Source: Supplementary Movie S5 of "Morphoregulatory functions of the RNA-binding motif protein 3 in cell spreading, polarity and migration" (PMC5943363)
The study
The authors lower or raise the level of RBM3, a cold-inducible RNA-binding protein, in cultured cells and examine cell shape, attachment to the substrate and movement.

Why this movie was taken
It belongs to a set of live recordings of B104 neuroblastoma cells comparing control, RBM3-knockdown and RBM3-overexpressing cells. This one is the knockdown condition: cells were transfected with EGFP plus an siRNA against RBM3, and 48 h later were lifted and replated onto glass coverslips coated with fibronectin (5 µg/ml). Green is EGFP, which serves to show transfected cells; it does not report RBM3. No other marker is described for this recording. Single panel, laser scanning confocal microscope, chamber at 35–37 °C with 5% CO2. Images were acquired every 5 min according to the methods; the file has 29 frames, and it is not stated that each is one acquisition. No clock or scale bar is visible in the frames supplied, and the start time after replating is not given.

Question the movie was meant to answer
What do the shape, edges and position of RBM3-knockdown cells do over time?

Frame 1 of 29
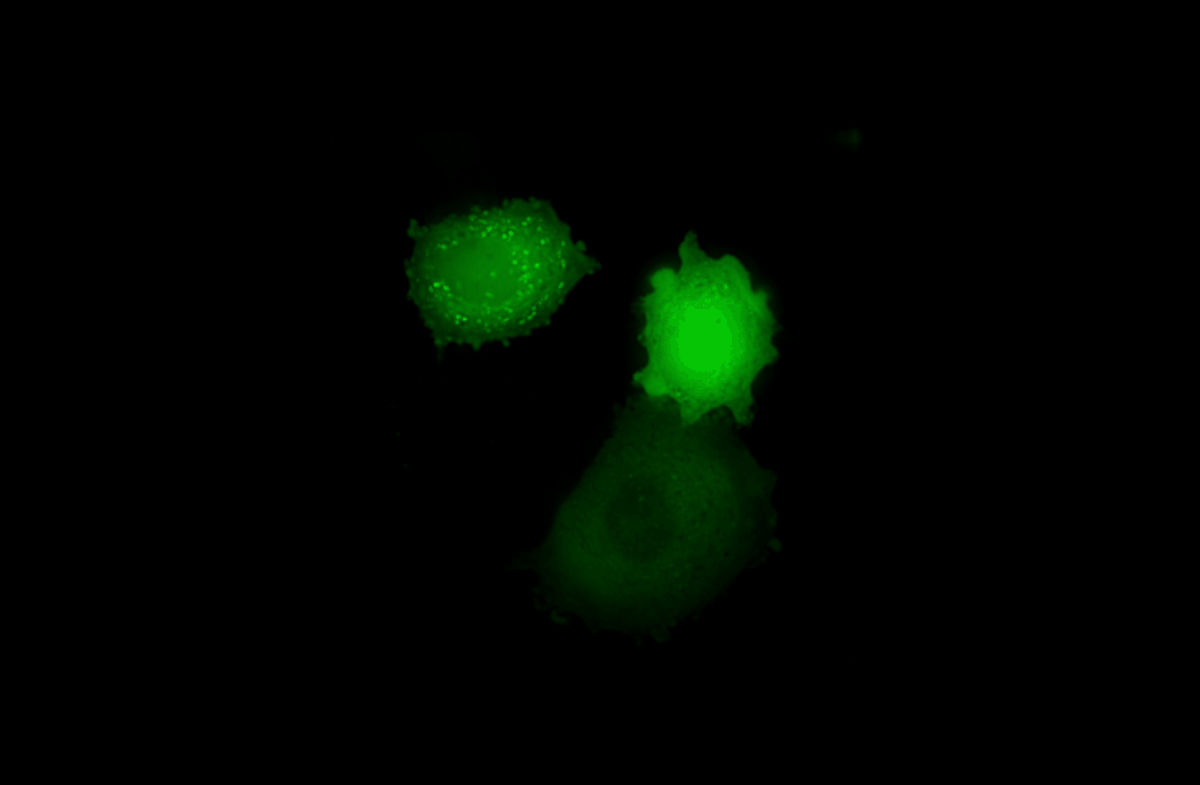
These are three B104 neuroblastoma cells attached to fibronectin, which cells typically grip through integrins. Integrins link the matrix to actin: branched actin polymerisation pushes out flat lamellipodia, bundled actin makes spikes, and myosin II contraction pulls edges back or, where membrane detaches from cortex, drives rounded blebs. A cell travels when one side keeps protruding and adhering while the other releases. RBM3 binds RNA and in other work supports translation, so its loss could shift this balance indirectly; the recording asks whether knockdown cells hold a front, and whether edge activity becomes displacement.

At the start, all three cells are adherent but none has a clear single leading edge. The upper cell is compact, fringed with short knobs and drawn into one pointed corner. Its brightest neighbour carries blunt, rounded lobes and tapered projections on several sides, suggesting that protrusion is spread around its perimeter; the lobes could be blebs or small ruffles, which only their dynamics can separate. The faint cell is broader and probably flatter, and touches or underlaps the bright one. EGFP brightness reflects expression and cell thickness, not the depth of knockdown. The upper cell's puncta surround its nucleus and are probably endosomes or lysosomes, though no marker confirms this.

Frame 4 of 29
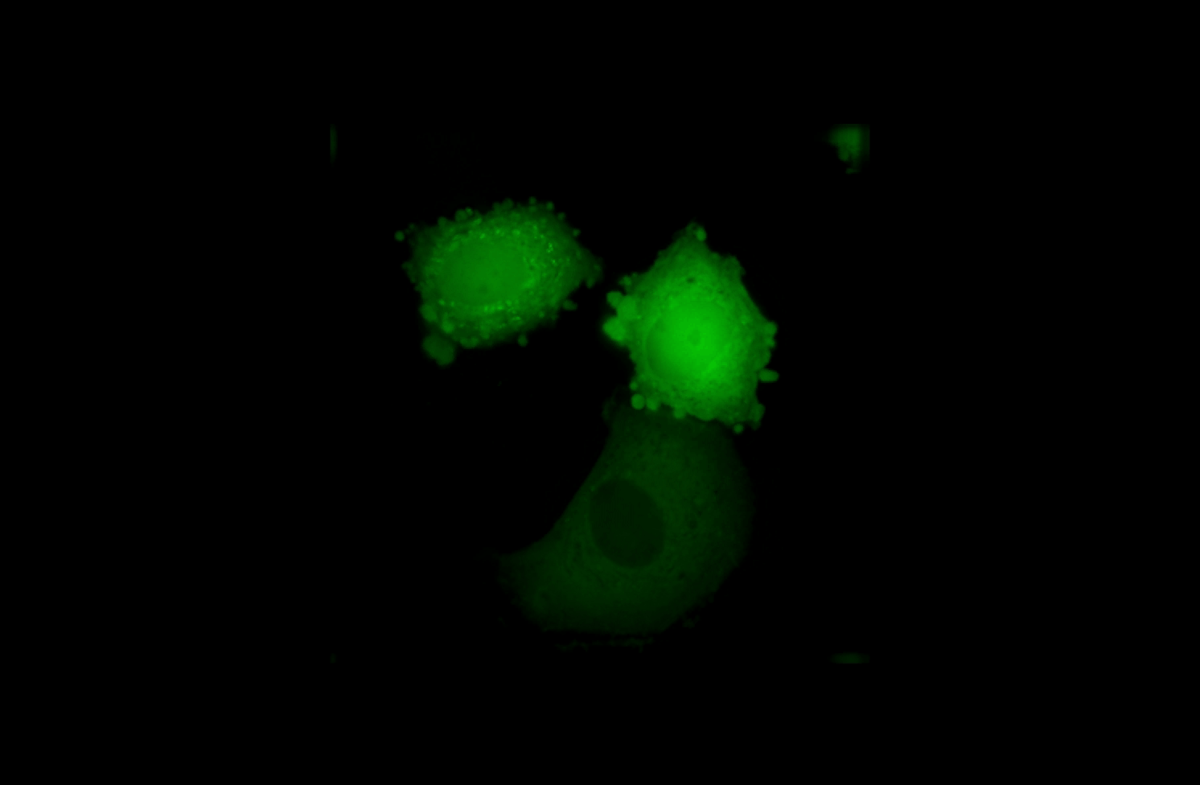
The two brighter cells are now blebbing over most of their perimeter while their bodies stay nearly in place, so edge activity is not becoming travel. The bright cell's early lobes and pointed, sheet-like projections give way to spherical, EGFP-filled buds that regroup from frame to frame, which favours blebs over ruffles for most of them. Probably myosin II contraction pressurises the cytoplasm and pushes membrane out where it has come off the cortex. In other cells a bleb lasts about a minute or two, so successive frames likely catch different ones, though the upper cell has a large bud at one corner that recurs and enlarges. Both cells stay spread with intact nuclei, which argues against late apoptosis but not stress or light damage.

The faint cell does the opposite: it loses its knobs, pulls in one flank to a smooth arc, and extends a broad lobe on the other side, its nucleus shifting slightly that way. This suggests early polarisation, so the response varies among transfected cells.

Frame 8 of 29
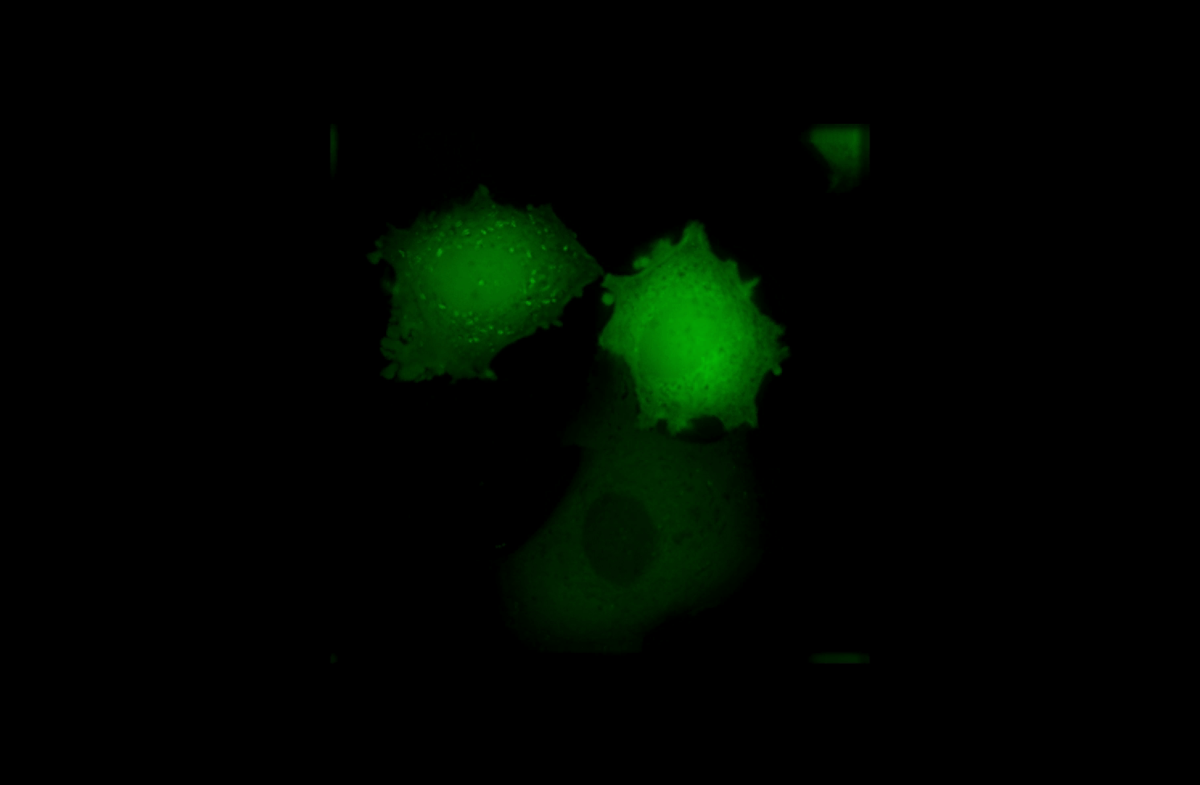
The two brighter cells now appear to be gripping the fibronectin more widely, converting some edge activity into spreading but not travel. Blebs keep changing position for several frames; then the bright cell shows pointed corners joined by inward-curving margins, the form taken when contractile cortex pulls between discrete adhesions, and its tip meets the upper cell's point. A focal shift toward the glass probably exaggerates this switch, and a few rounded blebs remain, so blebbing may continue higher up.

The upper cell's change is more secure: its recurrent large bud gives way to a broad, lobed sheet that persists, probably because actin and adhesions stabilised it. The nuclei of both cells hardly move.

The faint cell pushes a thin sheet alongside its bright neighbour while its far end also advances and its nucleus shifts slightly that way. Protruding from opposite ends weakens my earlier reading of early polarisation: it is stretching, without one dominant front.

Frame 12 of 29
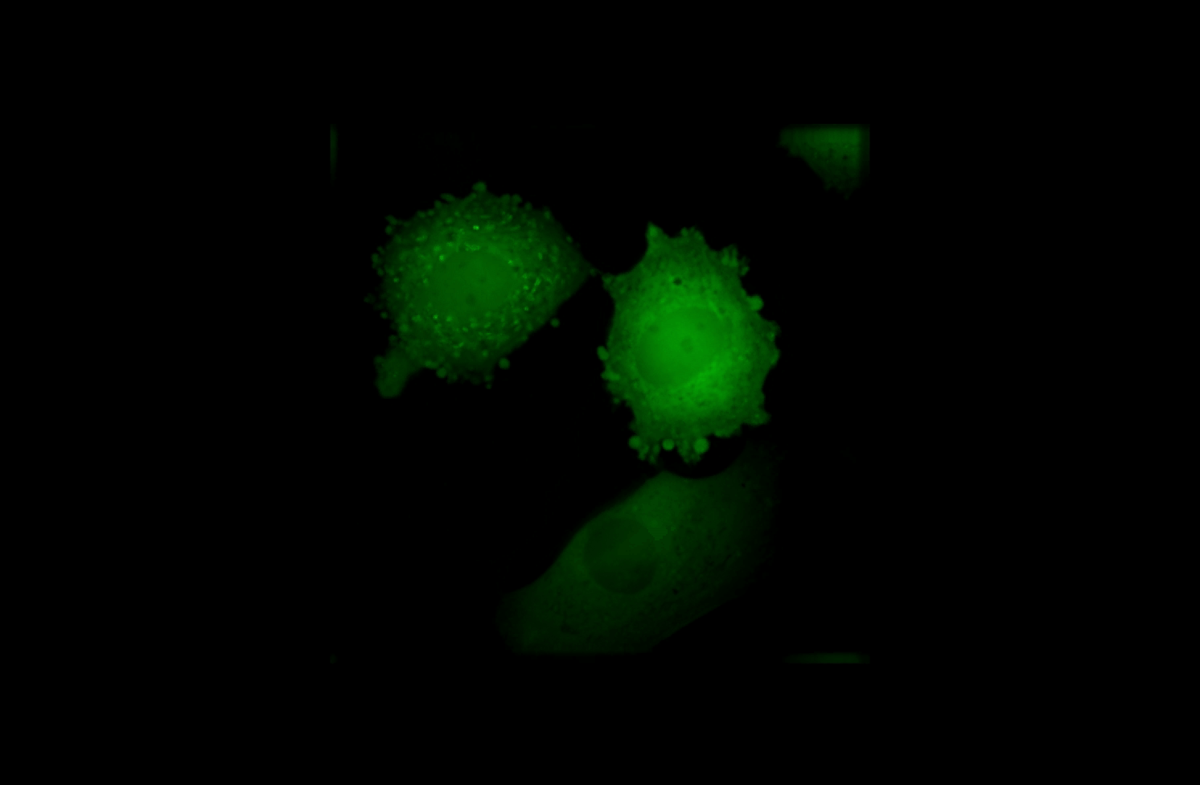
The faint cell lets go of its hold beside and partly under the bright cell, the clearest event so far. Its thin sheet is still there two frames ago and gone in the next, so about a quarter of the cell's visible area is lost in one step, leaving a smooth margin that curves in toward one remaining arm, while the nucleus shifts slightly away from its neighbour. Such sudden withdrawal suggests adhesions failed under stored contractile tension; contact-triggered retraction is another possibility. The cell is now more elongated, with its rear near the neighbour if the shift continues.

The two brighter cells return to blebbing: round buds line changing stretches of the bright cell's edge, and its lower margin pushes into the space just vacated, though its nucleus barely moves. A higher focal plane, now through that nucleus, probably exposes more blebs. The upper cell's lobed sheet narrows into a stalked bulb, so adhesion there was probably weak or short-lived. Yet that cell keeps the extra area it has gained, about a third more than at the start, with its EGFP dimmer but its total signal unchanged. It has therefore flattened onto the fibronectin even though this one sheet failed.

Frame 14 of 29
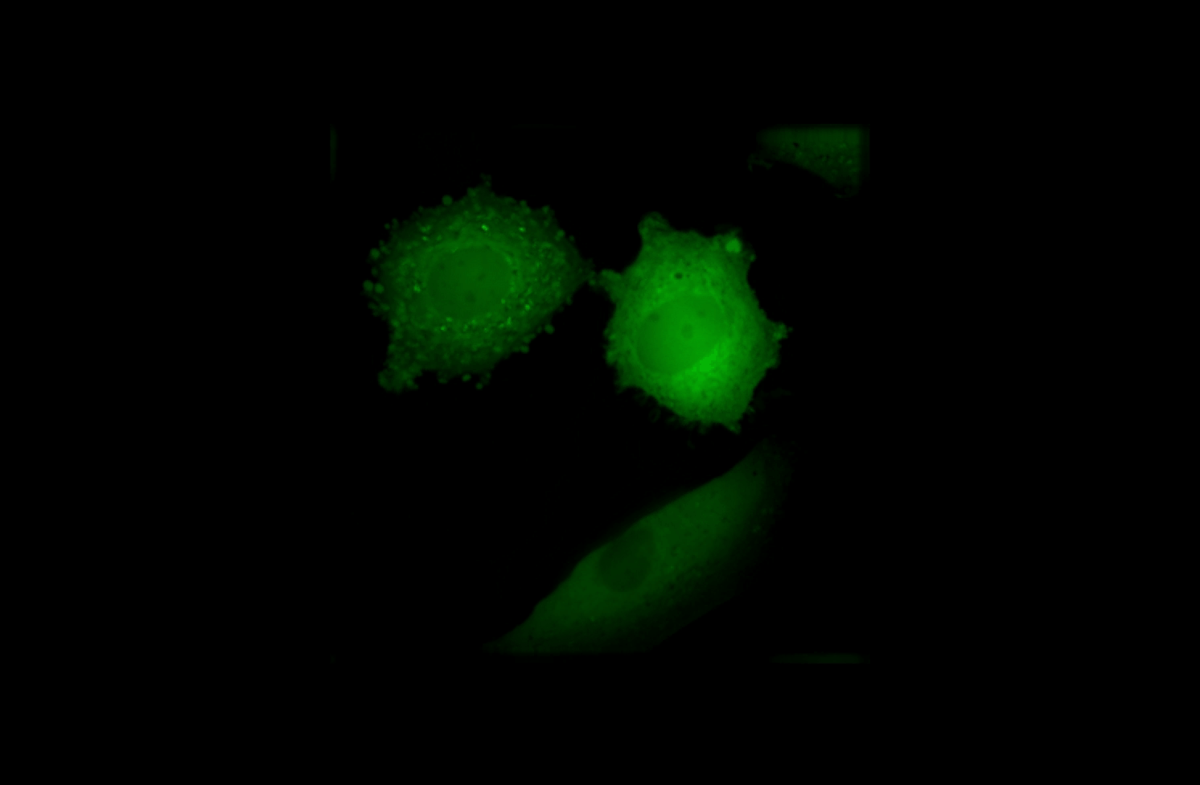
The faint cell continues to contract along the whole flank facing its neighbours and becomes a spindle. In one frame the curved recess left by the earlier release is drawn out into a nearly straight, smooth edge, and its blunt far end then tapers to a point. Its nucleus narrows as EGFP in the body brightens, probably because the cytoplasm is bunching into a thicker body. The opposite flank stays thin and advances slightly at one end, so a front may be forming there. Withdrawal continuing after separation leans toward stored tension, though contact could still have triggered it.

The bright cell also retreats, so its push into the vacated space was transient. Its blebbed lower margin pulls back, leaving faint wisps that may be retraction fibres or collapsing blebs, and its nucleus shifts slightly away while the upper cell's stays put. The upper cell keeps blebbing, its stalked bulb shrinking into a short, knobbly wedge. Neither is truly travelling.

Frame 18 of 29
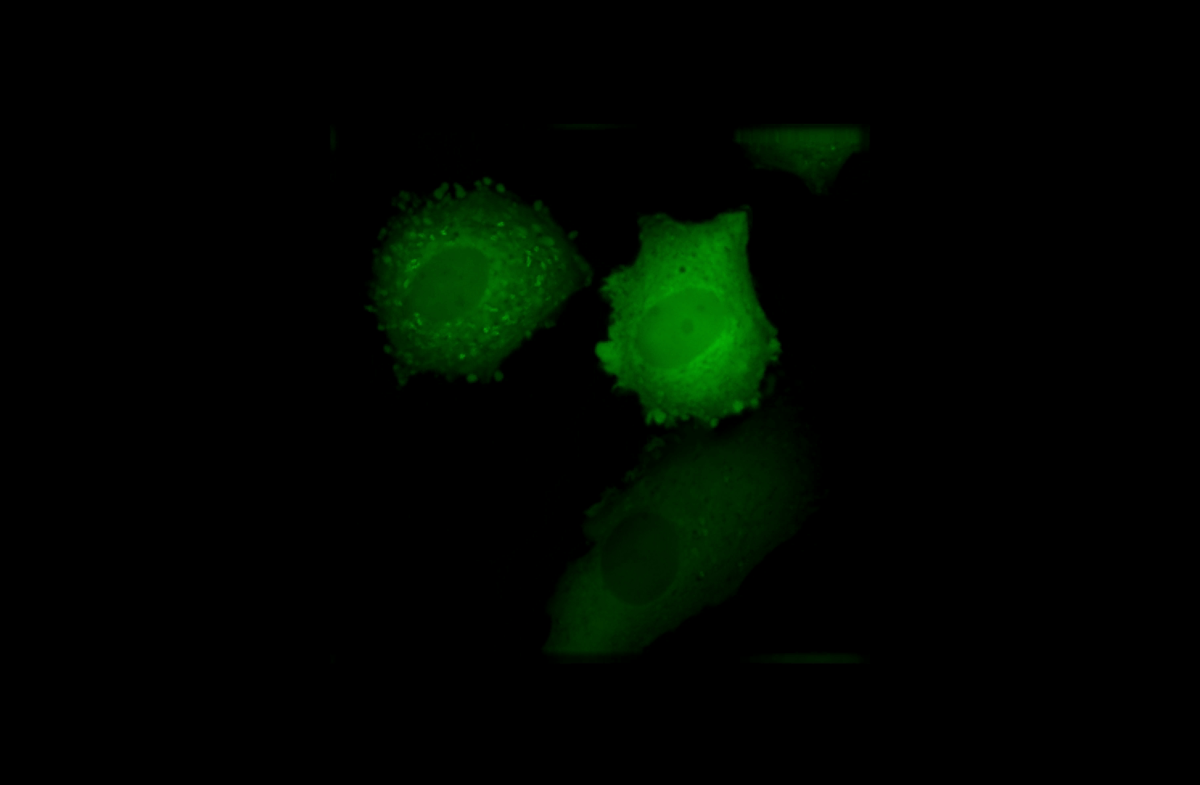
The faint cell reverses its collapse and spreads again, so the earlier contraction was a reversible cycle rather than rounding up or detachment. A thin frayed sheet first reaches up beside the bright neighbour; then the smooth flank becomes ragged and pushes the same way, probably by new actin-driven protrusion with some blebs, while the pointed far end withdraws along the border of the field. The nucleus rounds and enlarges as the EGFP dims, which fits a flattening body, though a focal shift may contribute. I suggested its rear would lie near the neighbour; instead that end advances. The nucleus does not simply follow: it first drops back, away from the neighbour, by about a third of its width, then returns to near its starting level, slightly toward the advancing end. This shows a polarised change of outline, but not yet travel.

The bright cell loses its tip contact with the upper cell and extends two corners away from the faint cell, bridged by an inward-curved edge, suggesting tension between adhesions. Blebs persist elsewhere and its nucleus stays put. The upper cell keeps blebbing and its wedge shrinks; its nucleus moves off-centre without a matching advance of its outline, suggesting internal repositioning rather than travel.

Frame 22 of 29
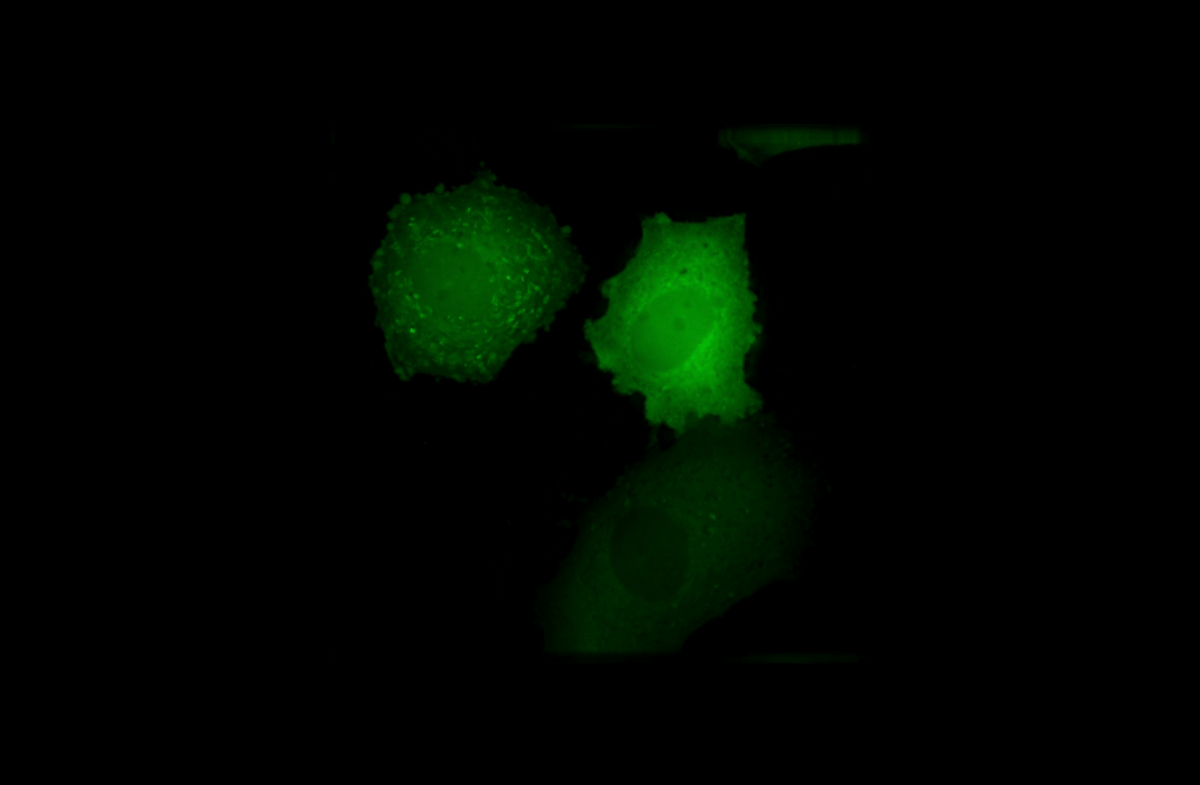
The bright cell changes the kind of edge it makes without covering more ground. Rounded buds line its lower edge for the first half of the interval, then give way to angular, jagged lobes there and on the flank facing the upper cell. These lobes first appear a frame before this one, when the nuclei of both brighter cells are still sharply in section, so focus alone is an unlikely cause; adhesive, actin-driven protrusion probably replaces blebbing for now. As it pushes toward the upper cell it draws in the opposite flank, leaving its area nearly unchanged. The two far corners and the taut edge between them persist, probably because their adhesions hold against contraction. Contact with the upper cell returns only briefly, and the nucleus barely shifts.

The faint cell extends a thin lobe beside its neighbour, then loses it within a frame, leaving wisps that may be retraction fibres. It widens on the opposite flank, so no single front dominates. The upper cell still blebs around its perimeter and its point blunts; the fading of its nuclear outline in this frame is probably a focal change.

A fourth cell, which I had left out, has been creeping into view at the field edge since the first frames. It now withdraws its pointed extension, leaving a smooth arc, consistent with adhesion release under tension.

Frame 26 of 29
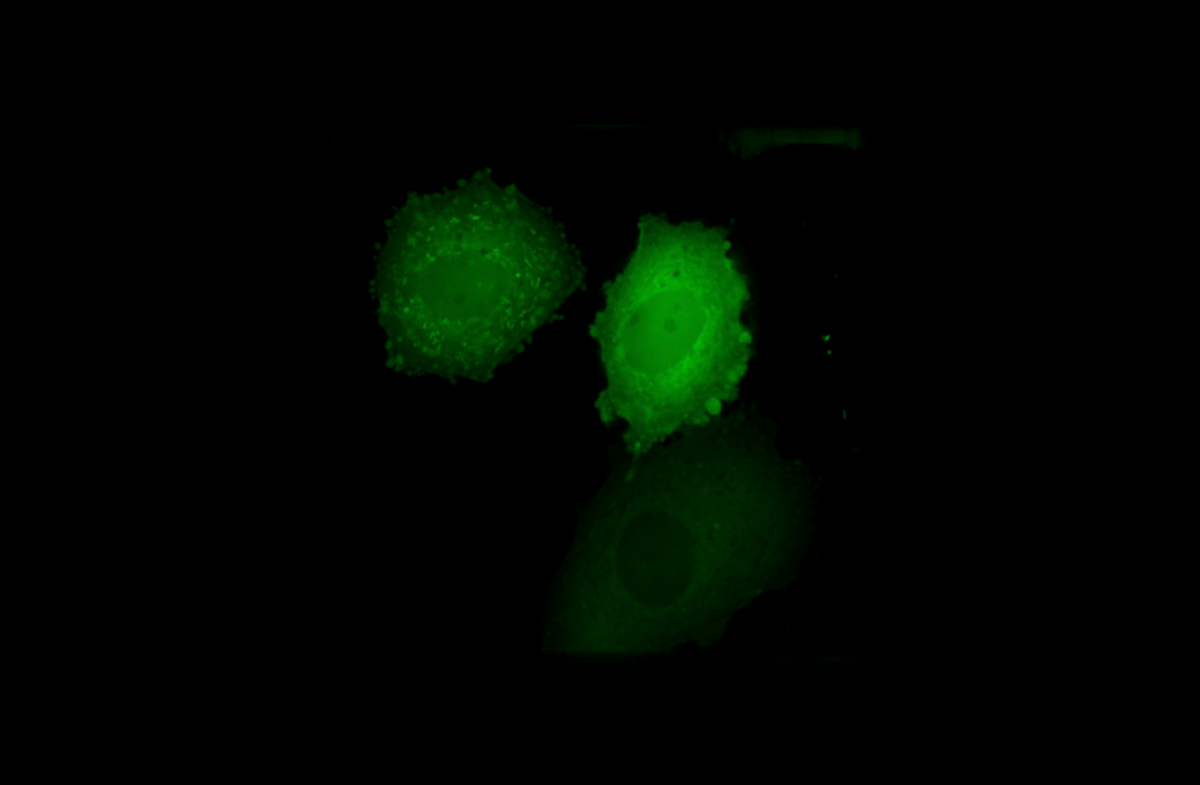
The bright cell rearranges its hold on the fibronectin and resumes blebbing along one flank, without losing spread area. The lobe facing the upper cell and the corner nearest the faint cell draw back early, while a tapered tongue extends over the faint cell's margin, so the body becomes narrower and longer rather than smaller. Of its two far corners, one holds, while the other reshapes and then gives way in the last frame to a bulging flank lined with round buds, including one large bleb. Its adhesion there probably yielded to contraction, and the released margin began blebbing. Both brighter nuclei are hazy two frames earlier and clearer now, so a shift in focal plane probably makes the return of blebs look more abrupt than it was. A thin strand from the tongue may be a retraction fibre or a fine protrusion.

The faint cell briefly extends a lobe on one flank, loses it, and later pushes out a rounded lobe on the opposite side, still without a lasting front. The upper cell continues blebbing in place. The fourth cell's visible part shrinks further at the border. Nuclear shifts remain small, so none of the three is clearly migrating.

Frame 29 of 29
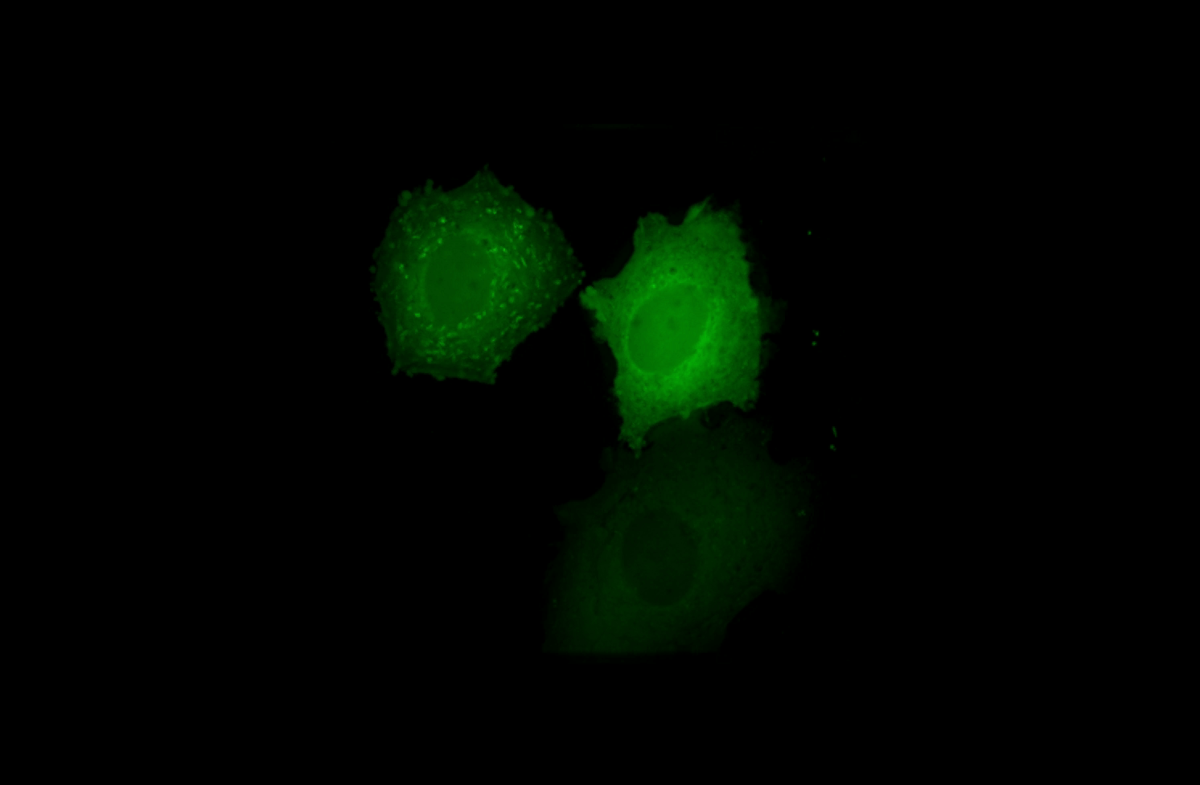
The bright cell extends new lobes and corners and ends slightly more spread, again without leaving its place. A lobe toward the upper cell's point grows step by step over all three frames, so that protrusion is real, and two corners on the far side re-form from the flank that had given way. Large round blebs still bud from its outer side until the last frame, when angular corners, inward-curving edges and a faint thin fringe appear, probably actin-driven sheets held by adhesions.

In that same frame the upper cell also looks flatter and less blebbed, and the faint cell shows a new pointed corner. Such simultaneous change suggests a focal shift toward the glass. The upper cell's nucleus changes too: its long axis, which pointed toward the bright cell, now lies across that direction, so it may have turned or deformed, or been cut at another level. The cell's outline does not turn with it.

The fourth cell has left view. By the end, the other three nuclei lie close to where this interval began. These cells protrude, bleb and retract repeatedly without sustaining a front; whether RBM3 loss causes this requires the control recordings.

